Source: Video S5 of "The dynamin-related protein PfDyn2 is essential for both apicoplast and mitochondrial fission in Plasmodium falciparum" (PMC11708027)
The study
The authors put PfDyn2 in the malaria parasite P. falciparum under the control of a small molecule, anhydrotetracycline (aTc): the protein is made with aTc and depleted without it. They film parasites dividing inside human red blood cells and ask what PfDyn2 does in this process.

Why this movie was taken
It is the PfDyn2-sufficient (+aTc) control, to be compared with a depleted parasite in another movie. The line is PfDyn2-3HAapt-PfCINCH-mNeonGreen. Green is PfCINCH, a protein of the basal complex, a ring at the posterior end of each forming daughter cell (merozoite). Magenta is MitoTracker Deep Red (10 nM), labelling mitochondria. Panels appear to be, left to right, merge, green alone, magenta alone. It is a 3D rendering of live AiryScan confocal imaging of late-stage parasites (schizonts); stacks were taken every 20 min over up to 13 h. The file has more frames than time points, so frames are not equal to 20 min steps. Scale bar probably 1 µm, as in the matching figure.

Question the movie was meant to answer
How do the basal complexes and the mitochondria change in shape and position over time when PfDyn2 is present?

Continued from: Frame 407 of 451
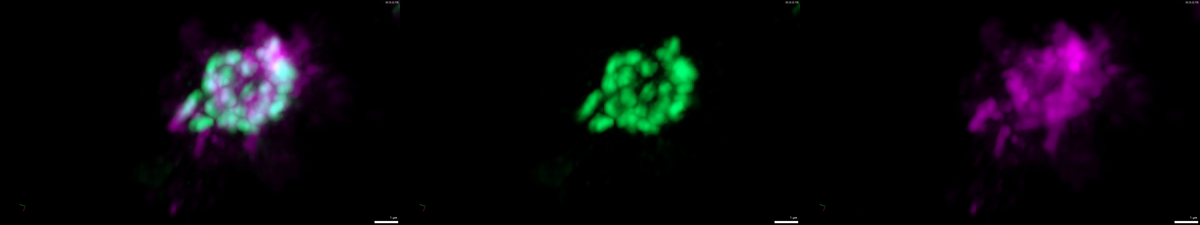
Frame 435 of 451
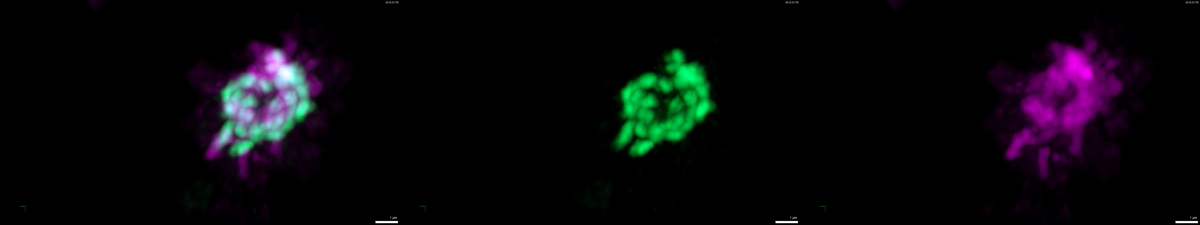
The schizont itself shows no change here: the same stack is first held, then turned as a rigid rendered view, with every PfCINCH piece and MitoTracker branch keeping its neighbours. The turn does add depth to the reading. The basal complexes lie around a central core that looks increasingly empty of both markers, and MitoTracker forms a partial collar around that core with a bright node on one side. This fits daughters arranged around a future residual body, with shared mitochondrion persisting near their basal ends.

The PfCINCH pieces stay compact from the changed angle and none opens into a wide ring, which makes contraction more convincing than one view could, though closure remains unproven. One MitoTracker rod stays aligned with an elongated PfCINCH bar and projects outward from it, so the two are probably paired in depth, as expected for a branch in a daughter. A neighbouring rod still lacks a visible link to the collar, but faint connections could be missed, so fission remains only suggested.

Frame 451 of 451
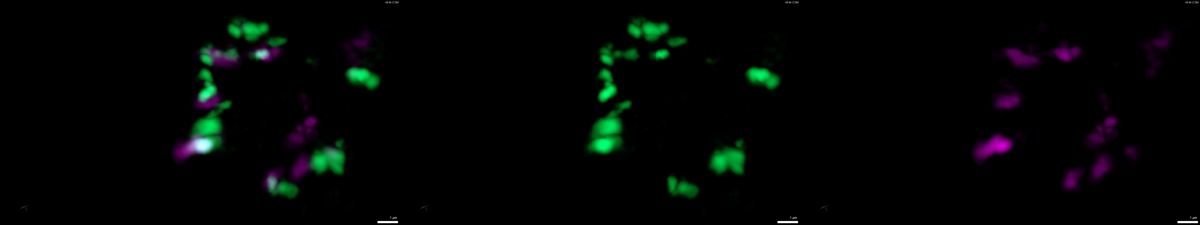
The schizont has almost certainly egressed: its daughters have scattered as separate merozoites, several with their own piece of mitochondrion beside the basal end. In one abrupt step, probably a single new stack about 20 min later, the 4 µm PfCINCH cluster becomes about 20 pieces spread over 9–10 µm. The pieces then only shift together as the view turns. The red cell and vacuole membranes are unlabelled, so their rupture is inferred.

MitoTracker forms about ten separate bodies with dark gaps of up to several micrometres and no central hub. This is the first strong evidence of mitochondrial fission, and the dispersal implies that the daughters were cut free. Either division finished in this interval, or the "shared hub" I described at frame 435 was already separate mitochondria packed together.

Several bodies sit directly beside a PfCINCH piece, as expected for a mitochondrion near a merozoite's basal end. Some PfCINCH pieces lack a visible partner. Conversely, one cluster of small mitochondrial fragments amid the scatter has no PfCINCH; it could be mitochondrion left in the residual body, which other work finds in about half of arrested schizonts (PMC10727503). Visible MitoTracker falls to roughly a third while PfCINCH keeps about three quarters, so lost daughters alone do not explain it; lower membrane potential or discarded mitochondrion may contribute. Merozoite movement and the field edge hide some pairs, so equal inheritance cannot be scored.

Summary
P. falciparum divides by building many merozoites at once. A PfCINCH-marked basal complex at each daughter's rear edge widens and then contracts, while one branched mitochondrion must be shared among the daughters. In this PfDyn2-sufficient schizont, the rings began open at 0.8–0.9 µm rim to rim (frame 1) and widened to about 1.3–1.4 µm over the next 2–4 h (frames 54–174). The mitochondrion stayed apparently joined while it passed through loops, trunks and a hub with spokes (frames 31–294). Counting abrupt pattern changes as 20 min stacks, this lasted just under 7 h. PfCINCH then drew inward while mitochondrial branches reached past it (frames 331–354): its projected area fell from about 30 to 14 µm². By frame 407, an hour or more later, the PfCINCH pieces were compact, mostly 0.4–0.6 µm, around a probable residual body. In the last new stack, roughly 9 h by this count, PfCINCH and mitochondrial pieces had scattered, almost certainly by egress (frame 451). The lobed and stretched shapes at frames 234–279 were probably movement during a stack, and the streaks at frame 317 a side view, not stages of division.

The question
The movie answers this partly. With PfDyn2 present, basal complexes go from open, widely distributed rings that widen by roughly half (frames 1–174) to a contracted central cluster (331–435), then to dispersed pieces (451). PfCINCH starts outside most of the mitochondrial signal and ends inside it: its radial spread falls from about 1.6 times that of MitoTracker (frame 1) to about 0.8 (354–384). The mitochondrion goes from a lobed, branched mass to a recurring hub with spokes (144–174, 294), extends branches beyond the rings (331–354), and ends as about ten separate bodies (451). Contraction is clearest at frame 407, and separation is clear only at 451. Turning views, depth blur and 20 min gaps hide ring closure, the moment of fission and whether every daughter inherited a mitochondrion. In the depleted parasite's movie, rings also widen and gather, but no comparable scatter appears by its end, over 11 h in; one parasite each cannot define PfDyn2's role.

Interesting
1. Mitochondrial division appears to finish late. A joined-looking organelle persisted until rings were compact (frames 354–435), so contraction may precede or accompany the final cut. Confidence is moderate, since packed mitochondria could look joined: in expansion microscopy, eight of nine schizonts in the contraction phase had already undergone at least one fission (PMC10727503). Imaging every 1–2 min with photobleaching of one branch would test continuity.

2. Mitochondrial arms lay beside or beyond particular basal complexes before division (frames 294–317, 331–354). Basal complexes might guide or hold branches, or branches may simply enter the available openings. Pairing is moderately supported; guidance is a guess. Expansion microscopy with an inner membrane complex marker could show whether branches pass through rings, and PfCINCH depletion whether rings are needed.

3. Mitochondrial bodies differ in size and brightness after dispersal, some PfCINCH pieces lack a visible partner, and one cluster of mitochondrial fragments has no PfCINCH (frame 451). This could reflect unequal inheritance, mitochondrion left in the residual body, differing membrane potential, or signal lost to movement. Confidence is low. Blocking egress with E64 and imaging a potential-independent mitochondrial marker would allow each merozoite to be scored.

